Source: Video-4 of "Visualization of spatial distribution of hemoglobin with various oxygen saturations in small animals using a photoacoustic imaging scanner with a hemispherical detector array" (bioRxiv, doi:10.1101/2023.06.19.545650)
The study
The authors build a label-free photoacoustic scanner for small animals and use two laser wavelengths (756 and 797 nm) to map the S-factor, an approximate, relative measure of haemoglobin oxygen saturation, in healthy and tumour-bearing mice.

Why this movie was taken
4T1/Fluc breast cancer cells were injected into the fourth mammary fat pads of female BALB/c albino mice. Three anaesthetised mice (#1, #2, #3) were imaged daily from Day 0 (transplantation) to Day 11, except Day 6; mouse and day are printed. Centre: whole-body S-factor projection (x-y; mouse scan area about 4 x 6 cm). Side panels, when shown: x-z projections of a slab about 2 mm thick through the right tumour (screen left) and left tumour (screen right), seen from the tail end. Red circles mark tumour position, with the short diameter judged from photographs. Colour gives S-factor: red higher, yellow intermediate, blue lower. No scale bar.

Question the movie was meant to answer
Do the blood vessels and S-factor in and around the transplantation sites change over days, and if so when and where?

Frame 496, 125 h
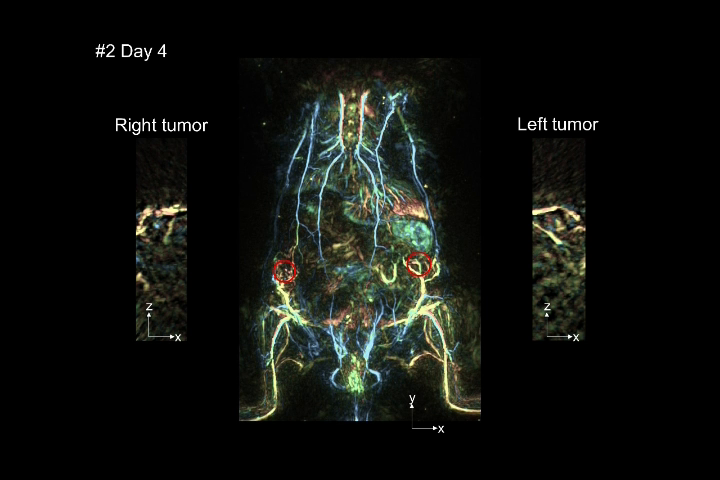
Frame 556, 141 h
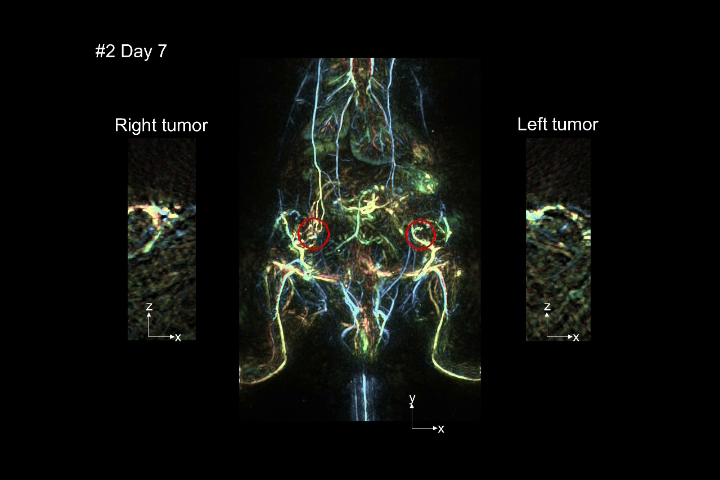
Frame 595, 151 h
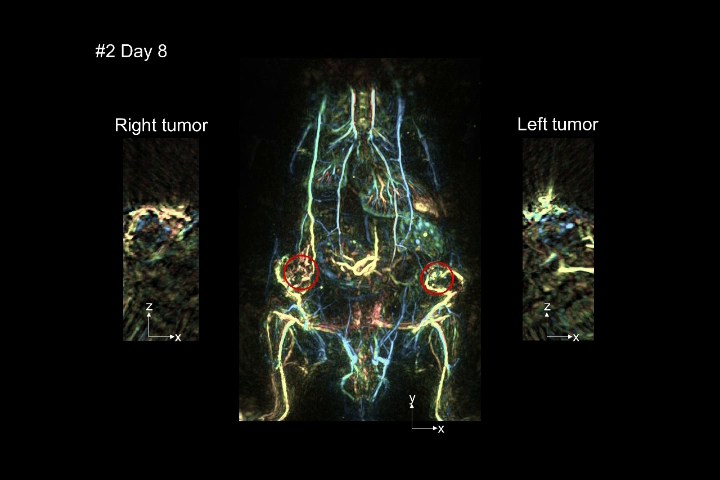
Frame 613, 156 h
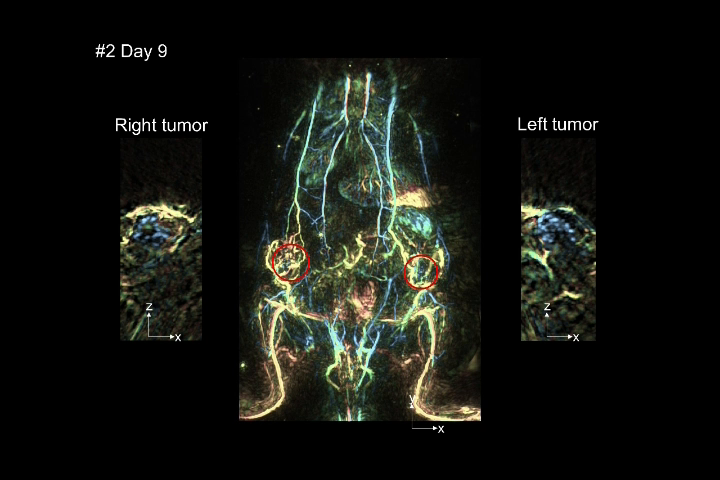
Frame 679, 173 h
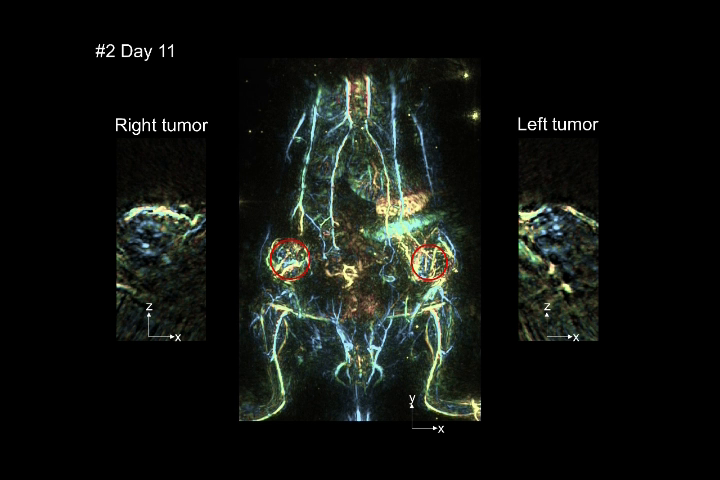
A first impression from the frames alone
Flank outflow becomes oxygen-rich before the cores turn oxygen-poor. Frames: the right flank vessel of mouse #2 (from Days 4-5, strongest on Day 8) and both inner flank vessels of mouse #3 (left by Day 3, right by Day 5) rise near the site and fade toward the chest. The outer flank veins stay low. Knowledge: venous blood becomes arterial-like when flow outstrips extraction or when shunts bypass capillaries. Inference: early tumour or injected tissue may act as a low-resistance shunt, so a remote vein could report remodelling before an obvious oxygen-poor core appears. Flow direction is unseen, and a dilated artery beside the vein is the main rival.

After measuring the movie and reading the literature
Oxygen-rich blood in some tumour-side flank veins
On three of six flanks, in two of three mice injected with breast cancer cells, a dark vessel of the flank turned oxygen-rich from the tumour end some 3 to 7 days later, while the other three flanks stayed dark or nearly so although their tumours also grew.

Flow direction, a sham injection and three-dimensional tracing are missing, so what follows is colour and geometry, not flow.

A vessel runs along the mouse flank from groin to armpit. It is blue, meaning oxygen-poor, on Days 0-2 in all three injected mice and along the left side of a healthy mouse. On 3 of 6 flanks, in 2 of 3 mice, it then turns oxygen-rich from the tumour end. Compared at the same distance from the tumour, the left vessel of mouse #3 goes from 49-51 to 73 on Day 3 and stays at 60-70 until Day 9; the right goes from 48-49 to 60-64 on most days; the right vessel of #2 goes from 50 to 55-61 from Day 7, and nearer the tumour from 48 on Day 3 to 64 on Day 5. The change is unsteady: #3 right is back at 51 on Day 4 and #3 left near 52 on Days 10-11. The left vessel of #2 shows one weak day; both of #1 stay at 48-53.

On rising flanks the colour fades toward the chest. Where a dark branch joins, the trunk lies between its two limbs at 6 of 9 vessel-days, all from two vessels; at the other three it matches the dark limb. This fits merging streams flowing headward and fits poorly with an artery dividing on its way to the tumour. A companion artery remains possible, since artery and vein run together in this territory.

The proposed order, outflow first and core later, holds for both rising right flanks against the authors' core curve, but #1 develops the same dark core without it. It is no general forerunner. A tumour-made shunt is not shown: blood around five of six sites was already fairly oxygen-rich on Day 0, and the left bed of #1 reached 66-74 with a flat flank vein. I favour rerouting of blood already oxygen-rich. Yet a test of visible connection did not cleanly separate rising from flat flanks, and midline vessels also vary between days, so why only some flanks respond is unknown.

The paper prints the series in Fig. S9 and this movie without mentioning the flank vessels. Enlarged red vessels on the same route are known in melanoma-bearing mice, without oxygen readings or daily timing. This is a new case of a known kind, in two mice.

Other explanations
1. Dilated artery, or artery beside vein, about 20%. For: the milk-line vessel holds both and both enlarge in tumour mice (PMC4045915); parallel strands are visible in #2 Day 7. Against: chest end lower than tumour end; three-way colours at 6 of 9 vessel-days. The two edges of the rising flank vessels differ by at most 6 points, where the #3 right midline vessel differs by 4-22; that control overlaps at its low end, so it weakens but does not exclude this rival.
2. Tumour-made shunt or low extraction as the main cause, about 20%. For: core S 79-84 in #3 right on Days 5-8 (Fig. 7, read off). Against: Day 0 bed values and #1 left.
3. Injection, Geltrex or depilation inflammation: cause not separable from the above, no sham. Against a uniform effect: 3 of 6 flanks do not rise clearly.
4. Colour, gut-overlap or whole-animal drift, about 5% for the whole effect, more for single days. For: other vessels do change. The right midline vessel of #1 rises from 50-56 (Days 0-4) to 65-77 on Days 9-11 and that of #3 swings between 47 and 94, so the flank is not the only vessel to vary. Against: in #3 Day 3 the right midline reads 48-53 while the left flank reads 63-70.

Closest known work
Nearest opened: PMC4045915. B16-F10 flank melanomas enlarge the red-coloured superficial epigastric vessel along the milk line up to the axillary node; vein area 9-fold, artery 6-fold, lymphatic 12-fold; 12 of 12 mice; saline side normal; mice examined at 14-23 days. Same likely vessel and remote remodelling. Left as new here: an oxygenation reading along the vessel, daily timing from Day 3, and 3 of 6 flanks not clearly responding.
PMC7154032 (opened): 4T1 tumours with highly oxygenated periphery and poorer core; no remote vein in the passages read.
PMC9359720 (opened): no match for vein, feeding or draining.
PMC5294462, PMC11262746, PMC13204650: titles and openings only.

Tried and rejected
- Last-third values as a day-to-day measure: replaced by matched distance; a first run of that test had a clipping bug giving 100 and was discarded.
- Outer flank vein as an oxygen reference: at the scale floor.
- #1 right Day 9 = 70: trace jumped to the midline vessel.
- #3 right Day 0 single block of 100: noise.
- Video-2 right last third = 71: trace left the vessel.
- Vessel width: noisy; #3 right 1.6-2.8 px on Days 0-2, 3.7 on Day 3, 2.5 on Day 7; no dilation claim kept.
- 'Neck and midline vessels do not shift': withdrawn; neck vessels were not measured and midline vessels do vary.
- Visible connection as the separating factor: not cleanly supported.
- Bed S-factor as predictor of the flank rise: rejected by #1 left.
- Literature searches found no daily oxygenation of a tumour-draining vein in open papers; reach is limited.

